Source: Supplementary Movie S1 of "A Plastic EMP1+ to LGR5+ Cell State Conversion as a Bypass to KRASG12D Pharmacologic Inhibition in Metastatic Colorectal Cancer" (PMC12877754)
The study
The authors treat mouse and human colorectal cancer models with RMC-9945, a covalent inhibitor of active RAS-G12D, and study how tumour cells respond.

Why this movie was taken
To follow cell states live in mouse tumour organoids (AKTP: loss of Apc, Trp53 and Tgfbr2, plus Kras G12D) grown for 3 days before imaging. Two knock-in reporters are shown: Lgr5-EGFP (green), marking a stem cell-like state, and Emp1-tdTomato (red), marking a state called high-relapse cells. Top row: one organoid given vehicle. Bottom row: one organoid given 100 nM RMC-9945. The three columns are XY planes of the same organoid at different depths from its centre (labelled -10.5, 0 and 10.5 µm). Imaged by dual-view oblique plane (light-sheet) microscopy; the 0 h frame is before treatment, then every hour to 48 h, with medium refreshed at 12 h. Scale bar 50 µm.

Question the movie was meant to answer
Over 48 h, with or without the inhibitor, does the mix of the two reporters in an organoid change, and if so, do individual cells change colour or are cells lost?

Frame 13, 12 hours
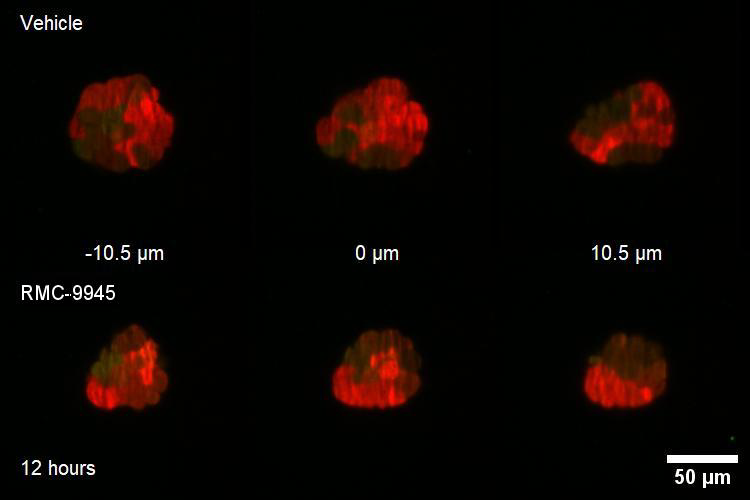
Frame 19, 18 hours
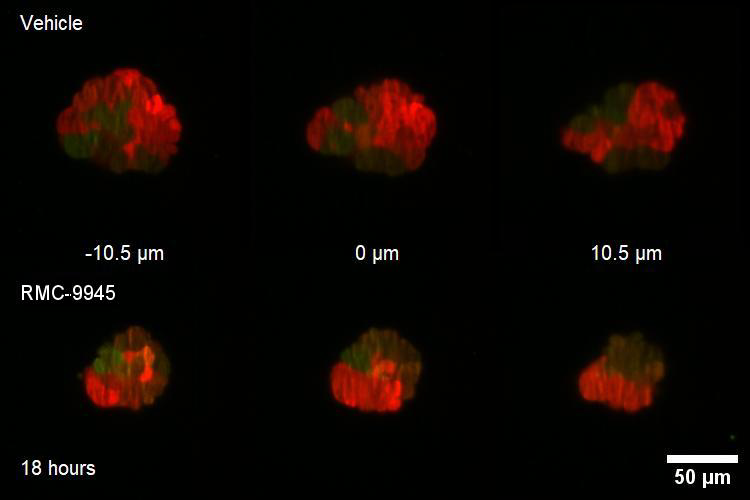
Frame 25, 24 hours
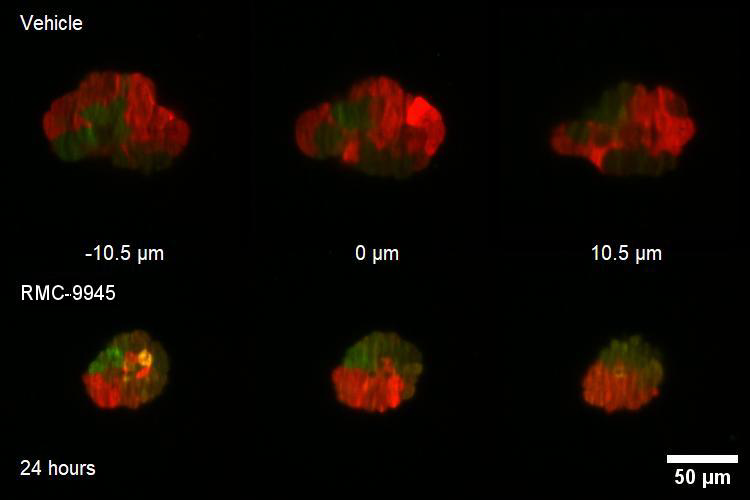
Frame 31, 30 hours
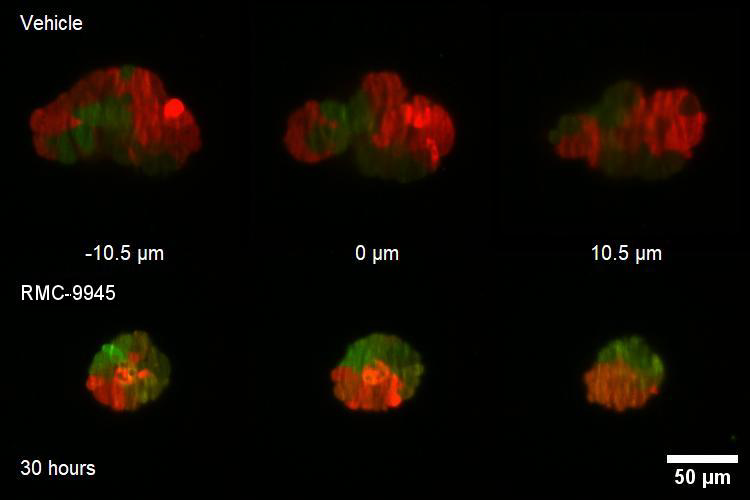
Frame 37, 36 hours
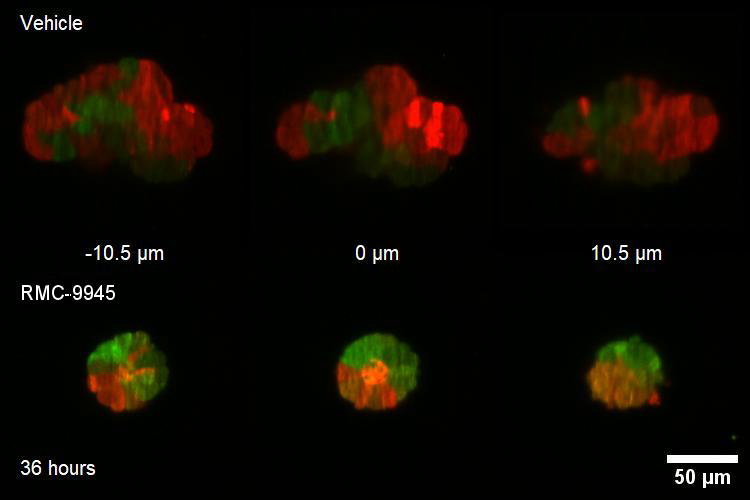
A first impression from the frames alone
Emp1-high cells pass through a long double-positive state: Lgr5-EGFP comes on well before Emp1-tdTomato leaves. Seen: the Emp1-high patch keeps its place and outline, gains EGFP from about 18-24 h, is clearly double-positive by 36 h and near balance at 48 h, while tdTomato falls only modestly. Known: fluorescent proteins are often long-lived, so tdTomato can outlast transcription. Inference: loss of Emp1 cells with outgrowth of Lgr5 cells would not give this intermediate in a non-growing organoid, so persisting cells probably change state. The overlap could be a true hybrid state or only reporter persistence.

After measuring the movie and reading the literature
Red label outlives Emp1 as cells turn green
In one drug-treated organoid a red patch of tumour cells turns yellow over two days, most likely because the green stem-cell reporter comes on while old red reporter protein lingers, which fits the conversion the authors report and does not by itself show a long-lived hybrid cell state.

The needed tests that could not be run are single-cell tracking, RNA in the yellow cells and a tdTomato half-life; the evidence is one treated organoid, compressed and in three planes.

The colour change is real. In the +10.5 µm plane, pixels that stay inside the Emp1-high patch throughout gain EGFP about 11-fold while tdTomato falls by about 46%; EGFP passes 30 units in 16% of them at 18 h, 87% at 24 h and all from 30 h. Vehicle red-high regions stay green-poor, and a red fragment shed beside the patch has less than half its green-to-red ratio. Red and green fine structure align inside the patch at 36-48 h even after stripe removal (0.66-0.70, against 0.13-0.22 in the red-low half), though not more than elsewhere at 24 h. Bleed-through is therefore unlikely.

Several measurements limit the claim. Near balance is reached in 98% of red-high pixels in this plane but only 32% and 28% in the other two. The patch is steady from hour to hour, yet its overlap from 0 to 48 h is 0.58. Red material is also shed or collects in the lumen. The red loss is not modest, and vehicle regions dim as much, so this pair does not show a drug-specific fall of the Emp1 reporter.

Is yellow a biological state? In bulk organoids of the paper, Lgr5 nascent RNA is up from 6 h and Emp1 nascent RNA down from 10 h, and by 48 h Emp1 mRNA is about 1 unit against 23 in vehicle. Yet the patch then still holds half its red and is at its most yellow. Red fluorescence is thus probably reporting past expression; the authors themselves say reporter readout depends on accumulation, and the reporters are mutually exclusive at steady state. Against this, nascent Emp1 is only about 2- to 3-fold down at 10-14 h, so hours of joint transcription are possible.

I conclude that persisting cells probably convert and that stable tdTomato explains most of the long overlap (about 0.75, inference). A true hybrid state as the main cause is about 0.13. The conversion is the paper's stated result, with arrows in Fig. 4C and population curves in Fig. 4D-E; the overlap length is not described in the parts I could open. Interest is low: yellow cells in this assay should not be read as hybrids without RNA or a short-lived reporter.

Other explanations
1) True hybrid state with both genes transcribed in the same cells. For: co-localised signal and incomplete nascent Emp1 loss at 10-14 h. Against: bulk Emp1 mRNA almost gone by 48 h, when the patch is most yellow. About 0.13 as the main cause.
2) Loss of Emp1 cells and replacement by Lgr5 cells. For: shed red debris, luminal red mass, outline drift. Against: plane area 3857 -> 3855 px, 92% of the 48 h patch lies inside the 24 h patch, EGFP rises in every common pixel. Not excluded without tracking; about 0.06 as the main cause, minor contribution likely.
3) Out-of-plane light or thin cells overlapping. Light sheet about 3 µm at the waist, planes 10.5 µm apart; adjacent red debris and red wedges remain greener-poor. About 0.05.
4) Bleed-through or display scaling: green lowest when red is brightest, vehicle red-high stays green-poor. About 0.01.

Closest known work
PMC12877754 (opened; source, nearest): same organoid and the conversion; dates the transcriptional switch. What is left as new is only the length of the reporter overlap and its unevenness between planes.
PMC7616986 (opened in passages): built the dual-reporter AKTP organoids; mutually exclusive reporters at steady state, plasticity between states; no KRAS-inhibitor time-lapse in passages read.
PMC6522484 (opened in passages): MEK inhibition raises Wnt activity and LGR5 mRNA in colorectal cancer organoids; no Emp1 reporter or live overlap in passages read.
PMC9592560 (abstract opening only): mixed crypt-base and regenerative stem states in colorectal neoplasia.
PMC12193387 (abstract opening only): fluorescent protein turnover in flies; general lead.

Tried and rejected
Otsu largest-region masks in the -10.5 and 0 µm planes jump between objects (minimum IoU 0 and 0.42), so their intensity curves after the jumps were not used; the 0 µm timing quoted comes from before its late jump at about 43 h. My first statement that both halves gain EGFP on the same clock was narrowed to the +10.5 µm plane. Hour-to-hour IoU alone overstated how fixed the patch is; 0-48 h IoU was added. Stripe removal lowered the red/green correlation but did not abolish it. Fitted tdTomato half-lives (30-92 h by window) were not treated as protein half-lives because vehicle dims too. Literature searches for reporter half-life gave no direct tdTomato value. Cell tracking was not possible: three planes, no nuclear marker, compressed frames.

